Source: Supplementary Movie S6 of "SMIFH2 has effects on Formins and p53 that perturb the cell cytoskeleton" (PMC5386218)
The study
The authors treat cultured human and mouse cells with SMIFH2, a small molecule used to block Formins (proteins that polymerise actin), and follow the cytoskeleton, the Golgi complex and the protein p53 over time.

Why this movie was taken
It compares living U2OS cells with normal and reduced p53 during SMIFH2 treatment (25 µM is the study's standard dose). Left panel: control knockdown (shControl). Right panel: p53 knockdown (shp53 #2). Cells express EGFP-LifeAct, which labels filamentous actin, and ECFP-Golgi, which labels the Golgi complex. The legend does not give the display colours; from the patterns, red appears to be actin and green the Golgi marker. The legend's heading mentions microtubules, but no microtubule marker is listed. Single basal confocal sections, same settings for both panels, one every 20 min; the printed clock runs from 00:00 to 20:00 (hours:minutes). The exact moment of drug addition relative to 00:00 is not stated. Scale bar 20 µm.

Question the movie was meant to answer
How do the Golgi complex and actin behave over time in SMIFH2, and does this depend on p53?

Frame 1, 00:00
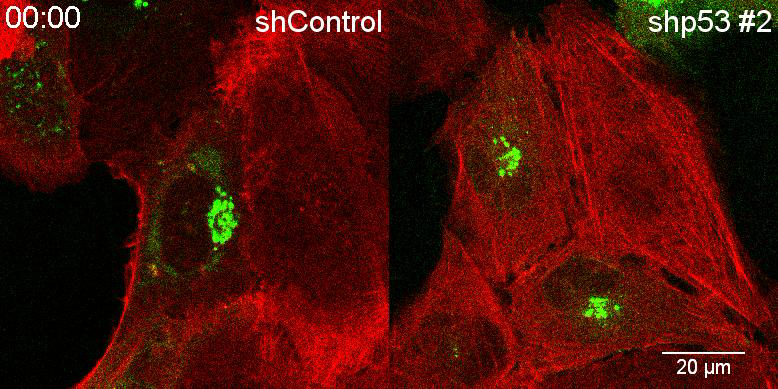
These U2OS cells hold their shape with filamentous actin, reported by LifeAct. Formins build its unbranched filaments by nucleating them and feeding monomers onto their growing ends, and myosin II bundles many of these into contractile stress fibres. In other work, the Golgi is held as a ribbon beside the nucleus by dynein-driven transport along microtubules, with actin and some Formins helping to shape it. SMIFH2 targets the Formin FH2 domain, so the experiment asks whether actin and Golgi organisation fail together, and whether losing p53, a stress-responsive transcription factor, changes the outcome.

At this point the cells are spread and both systems are largely intact, so any drug already present has not visibly dismantled them. The central control cell keeps its Golgi as a tight cluster against one side of the nucleus, and a continuous actin cable, probably under tension, lines its concave free edge with a few short protrusions. Two p53-knockdown cells also have compact Golgi clusters, and long parallel stress fibres cross this group more prominently than in the controls. That could reflect p53 loss or simply cell-to-cell variation. One control neighbour already has scattered Golgi puncta, so dispersal in a single cell cannot by itself be credited to the drug.

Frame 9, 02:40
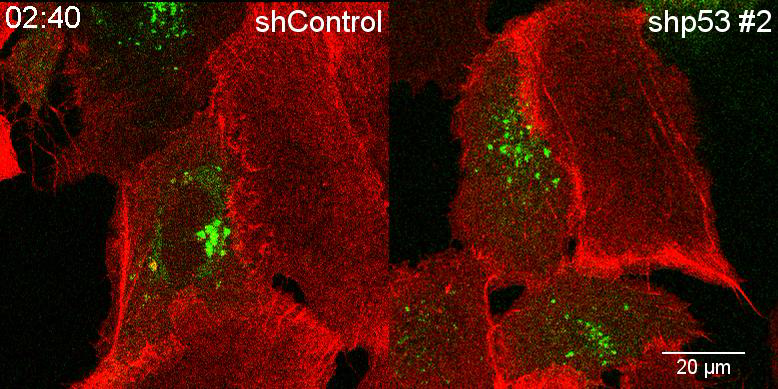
The p53-knockdown cells lose their internal stress fibres first, and their Golgi comes apart next. Most long fibres crossing this group thin within the first 20 to 40 minutes, leaving LifeAct mainly at cell borders and in a few edge cables. This fits filament turnover without Formin-driven replacement, and suggests SMIFH2 was acting near the start. Adhesion between neighbours then weakens: a gap opens beneath the large cell from about 01:20, and its retreating edge gathers a dense actin band, probably from continuing contraction or Formin-independent assembly.

One knockdown Golgi cluster loosens from about 00:40 and its neighbour's by 01:40; both are separate puncta by 02:40. Actin loss may remove a support for the ribbon, but lost microtubule focusing is at least as likely: in a companion film of control cells from the same study, compact microtubule asters dissolve within the first hour on the clock. The central control cell keeps a juxtanuclear cluster and its edge cable, although a thin lamella now reaches about 5 µm beyond the cable's starting position. A control neighbour shrinks back, leaving retraction fibres. The control cell above the central one already shows separate Golgi puncta by 02:00 to 02:40, so this small sample cannot show that p53 protects the ribbon.

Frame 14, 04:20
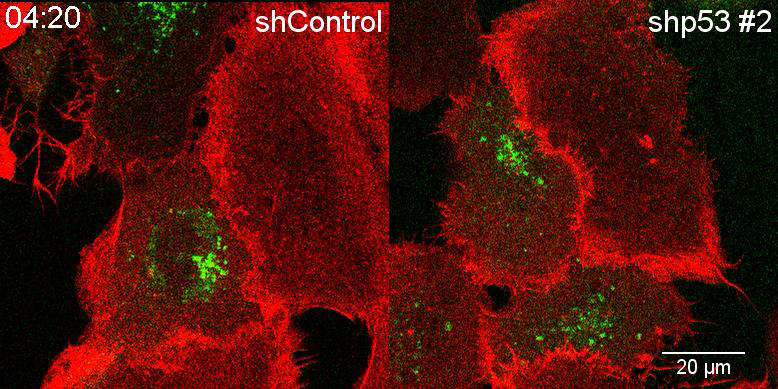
The control cells now lose their long actin cables too, so this failure does not need p53 depletion. The central control cell's edge cable frays over its lower part from about 03:20 to 03:40, leaving only a short upper stretch by 04:20, when the concave margin bulges outward. This suggests the cable's tension had been restraining an edge that other actin, perhaps Arp2/3-built, can still push forward. Beneath the large control cell, the actin-rich bridge between two gaps gives way by 04:00, leaving one larger opening.

In the large p53-knockdown cell, the last internal fibres shorten into fragments and then clumps, as if myosin were contracting fibres that had lost their anchorage or replacement filaments. Disassembly without contraction is also possible, since SMIFH2 lowers stress-fibre contractility in other cells (PMC8121067). LifeAct persists in broad, spiky borders, so the drug has not removed all filamentous actin.

The central control Golgi sheds small elements, clearly from about 03:20, but stays juxtanuclear. One knockdown cell's puncta draw closer together, while its lower neighbour's stay spread. Golgi dispersal is therefore not steadily one-way, although a single basal section may miss elements moving in depth.

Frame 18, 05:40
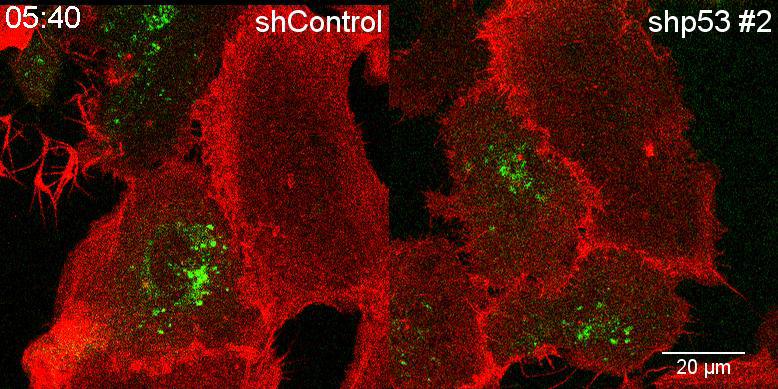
The control cell's free edge keeps advancing while contacts elsewhere give way, so protrusion continues after the long cables are lost. The bulge of the central control cell spreads along most of its formerly concave margin as a broad, smooth lamella, probably driven by Arp2/3-built actin, past a short cable remnant that still lines the upper edge. From 04:40 the large control cell separates from its neighbour, opening a smooth-edged gap that suggests residual contractility.

That central cell's Golgi now breaks into rounder puncta spreading along the nucleus, and the cell above scatters its elements more widely by 05:20. Golgi disruption therefore also progresses without p53 knockdown.

Among the knockdown cells, free margins stay ragged and spiky without a comparable broad lamella, which might reflect p53 loss or variation between cells. The large cell's contracted lower band thins, the gap beneath the middle cell closes, and the lowest cell peels from its neighbour, leaving retraction fibres. Their Golgi remains fragmented but near the nucleus, without steady further dispersal.

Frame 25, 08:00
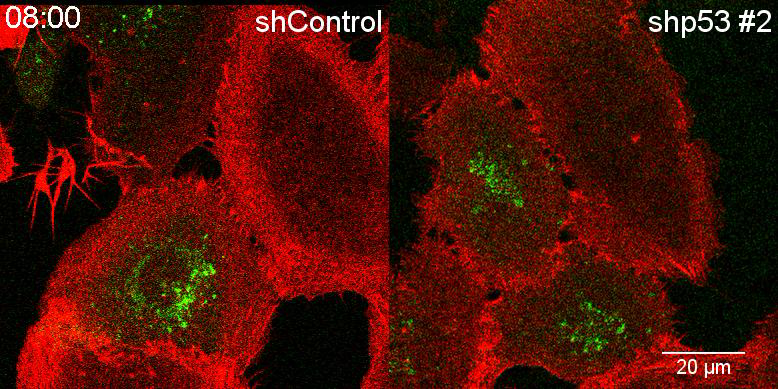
The large control cell reorganises its remaining actin into a broad peripheral meshwork instead of rebuilding stress fibres. LifeAct thickens into a wide band around its margin, most clearly along the lower edge, while the interior dims. The gap on its outer flank narrows steadily and is almost closed by 07:40, so these cells still spread, probably through Arp2/3-built networks. Since SMIFH2 also inhibits some myosins in other work, lower contractility could contribute.

Contacts keep failing locally. A hole enlarges where three control cells meet, and small holes open along the knockdown cells' borders by 07:40 to 08:00, as their border LifeAct weakens.

The two knockdown Golgi complexes spread loosely around 06:20 to 07:20, then gather into tighter, still granular clusters by 08:00. Some inward transport, probably by dynein, therefore seems to persist, although movement through the focal section could contribute. The central control Golgi stays fragmented beside the nucleus, so no clear p53-dependent difference emerges.

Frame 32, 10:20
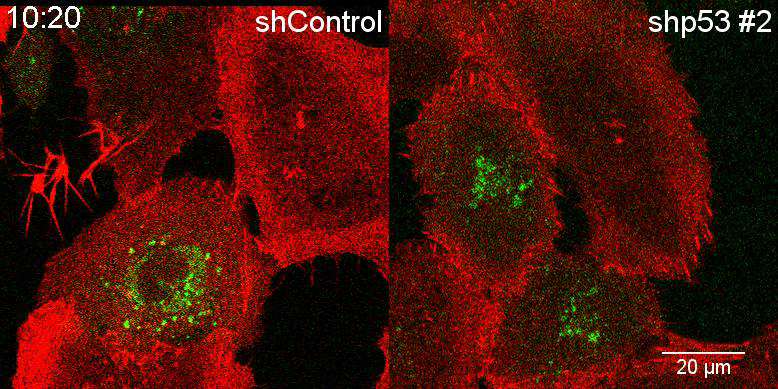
The control Golgi largely loses its one-sided arrangement. By 09:00 the central cell's elements and weaker perinuclear marker surround most of the nucleus, and at 10:20 they form a ring of separate round puncta, with the original flank still the densest. Weaker gathering toward a single centrosomal site would explain this, but so would loss of the links between stacks. The two knockdown Golgi complexes stay granular and comparatively compact, so p53 loss does not worsen dispersal here, though so few cells cannot show protection.

Control contacts keep yielding. The hole where three control cells meet roughly triples in area, to about 125 µm². The large cell parts from its outer neighbour between 08:20 and 09:40, briefly leaving retraction fibres, and its lower margin withdraws by about 8 µm, while a slit widens along its border with the central cell. Its broad actin band persists; the interior brightens only modestly, with short-lived LifeAct clumps at 10:00 to 10:20.

The knockdown cells seal several small holes and most of the gap beneath the lowest cell, while one border gap enlarges more than threefold. The large knockdown cell's outer edge rounds out and bears short radial bundles, evidence that some actin bundling continues in SMIFH2.

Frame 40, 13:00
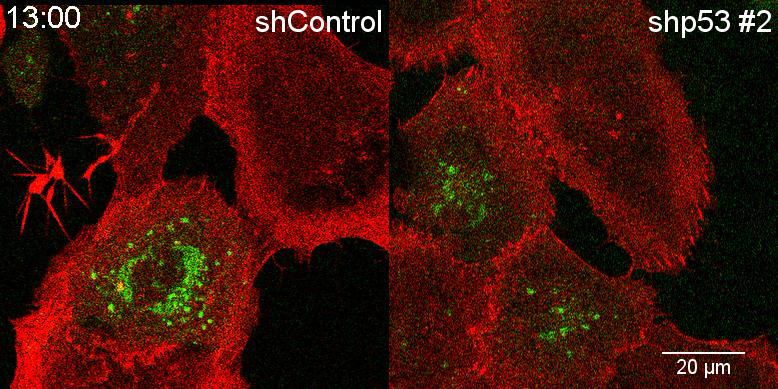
The cells keep remodelling their edges while adhesion fails in some places and re-forms in others. The slit between the large and central control cells stays open until about 12:00, then largely closes by 12:40, so contact formation persists in SMIFH2. The large control cell meanwhile keeps contracting or detaching: its lower margin withdraws about 6 µm further by 12:20, and a gap reopens along its outer flank from 10:40. It keeps LifeAct in a broad peripheral band around a dimmer interior, where small actin clumps come and go.

Among the knockdown cells, the border gap roughly doubles in area and lengthens until the large cell holds its lower neighbour by only a thin bridge. The middle cell spreads outward, replacing its spiky outer margin with a smooth, actin-lined concave edge, which suggests some remaining tension.

The knockdown Golgi complexes stay granular and fluctuate: the middle cell's shows fewer distinct elements, while its lower neighbour's draws together around 12:00 and loosens again by 13:00. The central control Golgi now forms dense crescents on both flanks of the nucleus, with round puncta outside them. Fragmentation thus persists in both conditions, without a clear p53-dependent difference.

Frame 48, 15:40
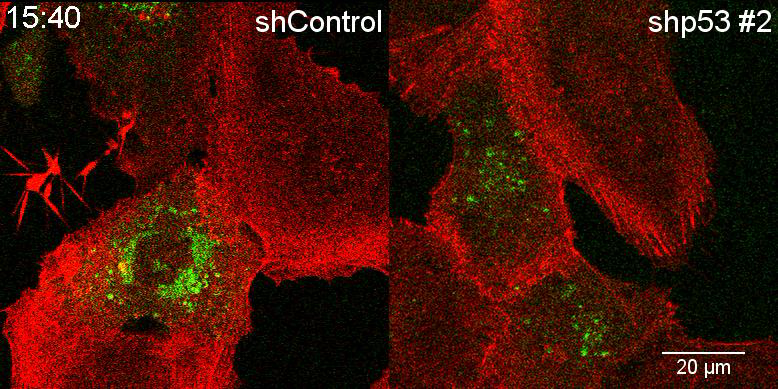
The cells still break and rebuild contacts, but actin bundles also become more organised. The slit between the large and central control cells reopens by 14:00, spanned by LifeAct-rich strands, then nearly closes from 14:20 onward as both margins spread. The hole where three control cells meet nearly fills. The large cell's lower margin advances about 8 µm by 15:20 while its opposite outer edge withdraws, so it can still coordinate protrusion with rear retraction.

Among the knockdown cells, the middle cell pulls in its outer flank and narrows, while the gap above it seals. The large cell's bridge to its lower neighbour is no longer distinct. Parallel bundles lengthen at its rounded end and others appear in the upper neighbour, perhaps through residual Formin activity, fading drug potency or other assembly pathways.

The middle knockdown Golgi gathers briefly, then spreads by 15:40; its lower neighbour's stays more clustered. The control Golgi keeps marker along both flanks of the nucleus, with a denser lobe on the original side and fewer outlying round puncta, so dispersal still varies cell by cell without tracking p53.

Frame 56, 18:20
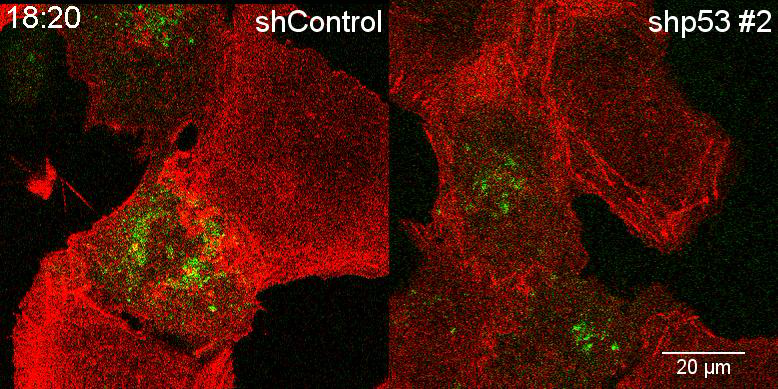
The large p53-knockdown cell now rebuilds long actin cables, extending the recovery that began with short bundles. Through 17:20 its lower border is mostly a diffuse band and its rounded end carries short radial bundles. From 17:40 continuous cables begin to line both, and by 18:20 they are long and distinct, with more toward its upper neighbour. Waning SMIFH2 is a plausible cause, because other work reports decay of the intracellular drug within 4 to 5 hours and cytoskeletal recovery after about 16 (PMC10218792); drug-insensitive assembly or renewed myosin tension could add to it. The control cells show no comparable set, but with so few cells that cannot be assigned to p53.

The large control cell spreads across its border with the central cell, its ruffled LifeAct-rich margin reaching the Golgi-bearing flank by 18:20, probably beneath it. Marker overlap there may therefore reflect stacked cells rather than actin on the Golgi. The cleft below the central cell lengthens until about 17:20, then narrows, while the three-cell hole reopens. The spiky actin remnants left by the withdrawn control neighbour round up piece by piece and contract into a clump by 18:20.

Both knockdown Golgi complexes draw into closer, still granular clusters, the lower one after scattering around 17:00. The control Golgi stays fragmented around its nucleus, so actin recovery has not yet restored a ribbon.

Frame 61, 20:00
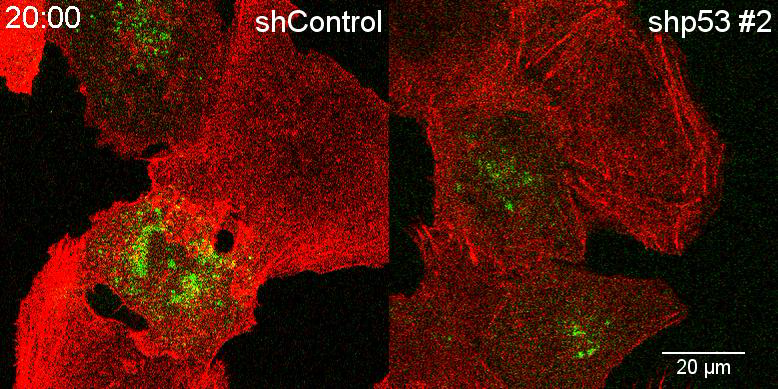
The large p53-knockdown cell keeps remodelling its recovered cables. Those along its lower border break into several shorter bundles, while long parallel ones form along its outer flank by 19:40 to 20:00. Bundle assembly and tension therefore probably persist. Control actin remains mostly a diffuse meshwork, although the lower control neighbour appears to gather finer parallel bundles in its dense outer margin, so some bundling is not unique to p53 knockdown. The lowest knockdown cell parts from its outer neighbour, which leaves the field within 20 minutes by 18:40, then fills the hole beside its remaining projection by 19:40, spreading into a pointed shape.

Control contacts still fail and re-form. The last spiky actin remnant has all but gone by 18:40, probably detached. The central cell's smooth free edge becomes ruffled from 19:00, suggesting that protrusion overtakes edge tension. The strands to the upper cell part by 19:40, and a thin bridge returns by 20:00. Holes open on two sides of the central cell, one beside its Golgi, perhaps through weak adhesion or local contraction.

The control Golgi remains fragmented around its nucleus, while the upper control cell's granular elements cluster. The lowest knockdown complex is almost as compact as at the start, though still granular. Actin recovery has restored no clear ribbon by the end, and these few cells show Golgi fragmentation with or without p53 knockdown.

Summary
U2OS cells keep their shape through a balance between contractile actin bundles, which Formins help build, and protrusive networks at the edge; microtubule transport and actin help hold the Golgi together. At 00:00 most of the cells with a clear Golgi have compact clusters, and stress fibres are prominent in the p53-knockdown group. Most knockdown fibres thin within the first 20 to 40 minutes, and the main control edge cable largely dissolves by 04:20. LifeAct shifts into borders and broad peripheral meshworks, so the cells still spread, probably through Arp2/3, while contacts repeatedly break and re-form.

The knockdown Golgi complexes separate into puncta between 00:40 and 02:40, and an upper control cell shows separate puncta by then too. The central control Golgi sheds elements from 03:20, fragments by 05:40 and surrounds most of its nucleus from about 09:00. Fragmentation persists, but the elements' spread fluctuates. From 15:40 the large knockdown cell rebuilds bundles, with long cables from 17:40 to 20:00, yet no compact ribbon clearly returns.

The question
The movie answers this partly. It shows clearly that actin and the Golgi both become disorganised and that neither change requires p53 knockdown (compare 00:00, 04:20 and 10:20). Actin reorganises into meshwork, and bundles later return most clearly in one knockdown cell (15:40, 20:00). The Golgi stays fragmented in both conditions, although some complexes draw together late. Microtubules are unmarked here, but in a companion film of control cells their focused asters dissolve within the first hour, so loss of microtubule focusing is a likely contributor to Golgi dispersal.

A strong dependence of fragmentation on p53 is not apparent. Edge behaviour differs more: the central control cell advances a broad, smooth lamella about 15 µm by 08:00 (04:20, 08:00), while knockdown margins look spiky. The legend of a companion actin film reports that lamellipodial protrusions are absent in both p53-knockdown lines, which fits, but this movie has too few cells to establish it. Only about three Golgi complexes could be followed well, in single basal sections. With no vehicle control in this movie, unstated drug timing and residual p53 unknown, neither drug causality nor p53 independence is established.

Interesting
First, actin bundles return in the large knockdown cell (17:40 to 20:00) while its neighbours' Golgi stays granular. Other work reports intracellular SMIFH2 decaying within 4 to 5 hours and a normal cytoskeleton and Golgi after 16 (PMC10218792), so waning drug is plausible and Golgi repair may simply lag here. Confidence is low, because the recovering cell has no clearly visible Golgi. Drug re-dosing, with actin, microtubules and Golgi imaged in the same cells, would test this.

Second, spiky LifeAct-rich remnants remain where a control neighbour withdrew (from 04:20), contract into a clump by 18:20 and are almost gone by 18:40. Their long persistence and late collapse are clear; their identity is not. They may be retraction fibres or cell fragments with slowly turning-over bundles. Photobleaching, membrane labelling and fascin staining would distinguish these.

Third, rounded holes open beside the central control cell's Golgi by 20:00. They could be failed contacts or, more speculatively, openings through thin cytoplasm under low contractility. Confidence is low. Membrane and junction markers in three dimensions, plus myosin inhibition without SMIFH2, would help decide.

